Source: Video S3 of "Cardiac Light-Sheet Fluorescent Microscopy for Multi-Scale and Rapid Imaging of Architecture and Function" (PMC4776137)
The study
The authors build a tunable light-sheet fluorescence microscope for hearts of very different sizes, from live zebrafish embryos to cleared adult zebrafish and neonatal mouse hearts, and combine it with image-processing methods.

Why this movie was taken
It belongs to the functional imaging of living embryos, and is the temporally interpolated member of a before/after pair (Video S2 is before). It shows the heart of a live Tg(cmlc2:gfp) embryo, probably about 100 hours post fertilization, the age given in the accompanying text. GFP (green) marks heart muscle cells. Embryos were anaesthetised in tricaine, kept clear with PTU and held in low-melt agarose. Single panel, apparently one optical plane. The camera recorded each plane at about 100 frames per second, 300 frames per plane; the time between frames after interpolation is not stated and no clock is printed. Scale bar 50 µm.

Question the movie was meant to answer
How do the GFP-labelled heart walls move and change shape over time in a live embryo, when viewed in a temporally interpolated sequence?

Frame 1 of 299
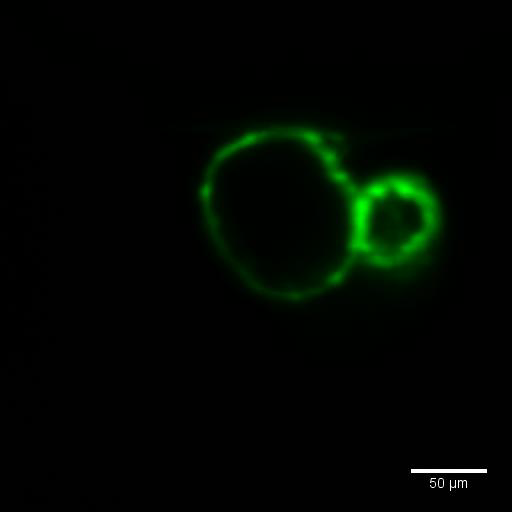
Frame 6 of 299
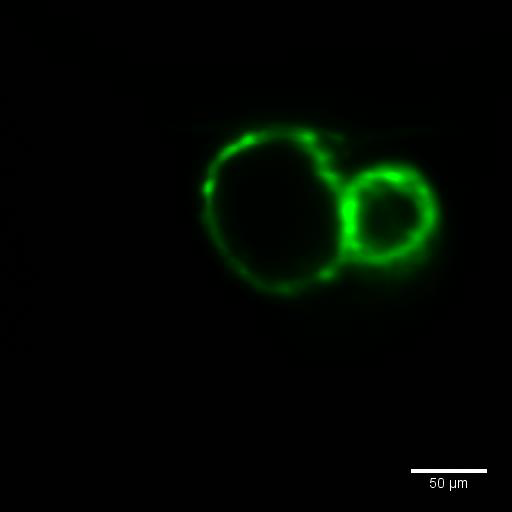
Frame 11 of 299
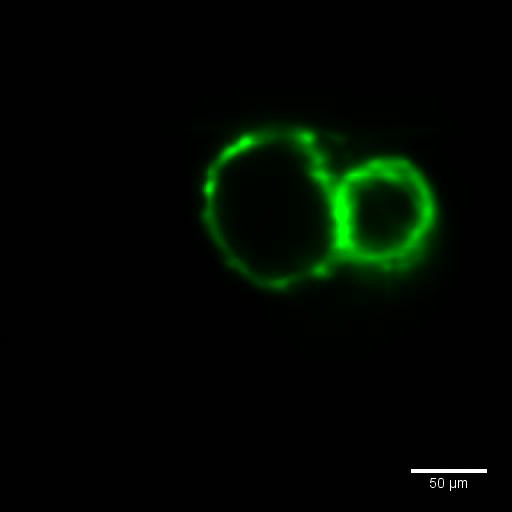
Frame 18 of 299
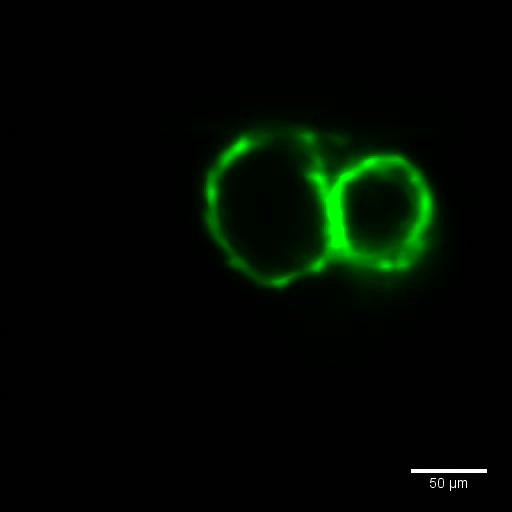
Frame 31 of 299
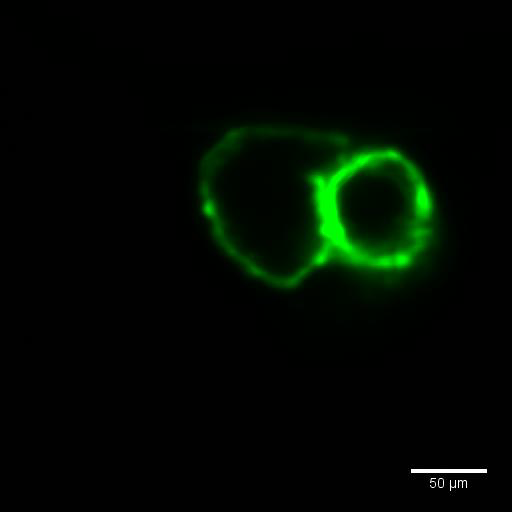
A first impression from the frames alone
The heart keeps nearly constant total length while the shared junction shuttles between the chambers like a piston. Seen: by eye, using the scale bar, the distance from atrial far wall to ventricular far wall stays at about 149-159 µm in the frames compared (1, 18, 31, 85, 123, 151, 171, 199, 241, 299). Meanwhile the atrium changes from about 76 to 108 µm wide and the junction moves more than 20 µm. Inference: the ventricle shortens mainly by drawing the junction toward its far wall, and the atrium takes up that space. This would let ventricular systole help fill the atrium with little change in the heart's outer envelope, as if pericardium or attachments fixed the two ends. Established: in mammalian hearts, motion of the atrioventricular plane couples the chambers this way. The background does not address whether it operates in an embryonic heart. One plane gives length, not volume, and the ventricle's vertical size changes strongly.

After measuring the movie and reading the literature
Fish heart chambers trade space at steady length
In one slice of a beating zebrafish embryo heart the overall length varies by only about 8% while the wall between atrium and ventricle swings by about 27 µm, so the atrium takes up room as the ventricle shrinks; the wall seen is where the two chambers press together, not the valve opening, and nothing shows that the ventricle pulls blood into the atrium.

The tests that would prove a pump mechanism (3D outer volume, venous inflow, a weakened ventricle, an opened pericardium) cannot be run on these movies. What follows is geometry in one plane of one heart, with a second recording for comparison.

The first reader saw a heart whose length hardly changes while the wall between its chambers moves back and forth. That is there. In all 299 frames the length is 145-157 µm, whereas atrial width changes by 33 µm, ventricular width by 28 µm and the junction by 28 µm; the widths are opposed, r = -0.96. In S2, the same preparation before interpolation, length varies less than half as much as both widths in 8 of 10 beats, and the junction moves more than either far wall in 10 of 10. "Nearly constant" means about 8%, and the far walls themselves move 10-11 µm.

The piston reading holds only in part. The S3 plane contains no valve opening: an unbroken bright wall separates the chambers in every frame. The ventricle does not simply shorten along the axis: during ejection its upper wall moves further than the junction in 10 of 10 S2 beats. Timing departs too: the atrium first enlarges by outward motion of its far wall while the ventricle has barely shrunk, and the junction moves another 11 µm after the ventricle stops shrinking.

During ejection the exchange is close: atrium +2,481, ventricle -2,688, combined -193 µm² in S3, and combined change is under a quarter of the ventricular loss in 9 of 10 S2 ejections. Over the whole beat combined area varies about 14%, partly a tracing notch.

S1 cuts through the open canal. Its junction moves more than either far wall in 23 of 23 beats by the upper notch and 22 of 23 by the lower muscle. Yet length is steadier than half of both chamber widths in 23 of 23 by the first landmark and only 4 of 23 by the second, and its atrial edge is partly cropped. S4's silhouette varies about 5%, a projection only.

The source paper measures ventricular strain and volume; Fig. S5 displays the moving wall without comment, and Figs S2 and S7 concern synchronisation. The nearest zebrafish paper plots total and chamber volumes, with the total oscillating; another calls mirror-image chamber areas expected. In humans the mechanism is established.

I conclude that the geometry is sound and modestly interesting, a new case of a known kind. Suction, assisted filling and pericardial fixation remain inference.

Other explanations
(1) Ordinary alternation with passive deformation: atrium empties into ventricle, then refills from the veins while the ventricle ejects. For: mirror-image areas are expected and in print (PMC6826023); early far-wall motion. Against as a full account: does not by itself require steady length. About 0.5-0.6 that no suction is needed (compatible with the geometric description).
(2) True AV-plane piston with suction. For: AV canal shuttles in S1 (22-23 of 23 beats), combined area nearly flat during ejection. Against: no valve in the S3 plane, upper wall moves further in 10 of 10 beats, timing mismatches, lower landmark in S1 only 4 of 23, no flow or pressure data. About 0.3 as a contributor.
(3) Out-of-plane motion: S4 shows a long ventricle that one plane cuts across, so a far edge can stay put by change of section. For: single plane. Against: S1 in another plane shows a similar canal shuttle. About 0.2 as a main cause of the steady length.
(4) Threshold, interpolation or display artefact. For length: disfavoured, S2 and half-maximum edges agree. For the 7% outer area: partly true (glow).
(5) Agarose or pericardium holding the ends: not testable, neither is labelled, and the ends do move 10-11 µm.

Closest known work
Nearest overall: PMC8221393 (opened): 2-5 dpf zebrafish light-sheet; atrial, ventricular and TOTAL intracardiac volume plotted; at 4 dpf the total oscillates, mean about 9.5x10^5 µm³. Same: total versus chambers through the beat. Differs: luminal not outer volume, amplitude not given in the text read, figure not viewed, no junction motion in the passages read.
PMC6826023 (opened): 48-52 hpf; "expected mirror-image contraction and relaxation patterns of the atrium and ventricle". Same: reciprocal areas. Differs: no length or junction in the passages read.
PMC10283270 (opened): 3D tracking of representative cells in atrium, ventricle and AV canal at 3 and 7 dpf, largest displacement in the atrium. Same: AV-canal displacement. Differs: no constant-length or piston reading in the passages read.
PMC7380006 (opened): human total heart volume falls 4-11% in systole, atrial inflow drawn by AV-plane displacement. PMC4015552 (opened): human total volume variation 5.9% at rest, longitudinal share about 60% LV, 80% RV. Same: proposed mechanism. Differs: adult human.
Abstract only, not opened: PMC5330030, PMC7052588 (AV-plane displacement), PMC7677892 (pericardium in simulation).
Left as new: the measured length steadiness with junction shuttle in an embryonic zebrafish heart, one plane.

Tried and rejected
Fixed-threshold segmentation: ventricular contour merged with atrial wall, outlines at threshold 25-40 leaked through the dim atrium; those chamber areas and heights, and S2 by that method, were dropped. First S1 areas leaked and gave a meaningless positive A-V correlation (0.70); replaced by wall and notch positions. S1 lower-notch trace hit its search limit and was not used; the lower AV muscle centroid was used and is reported although it weakens the claim (4 of 23); its search window was fixed, which may understate its motion. S3-to-S2 frame matching gave no pixel match, so only derived measurements are compared. One S2 beat with an outlying ventricular trace was kept in the counts. Ten literature searches returned no zebrafish paper stating a constant-length shuttle; title/abstract search of open papers, so weak evidence of absence.

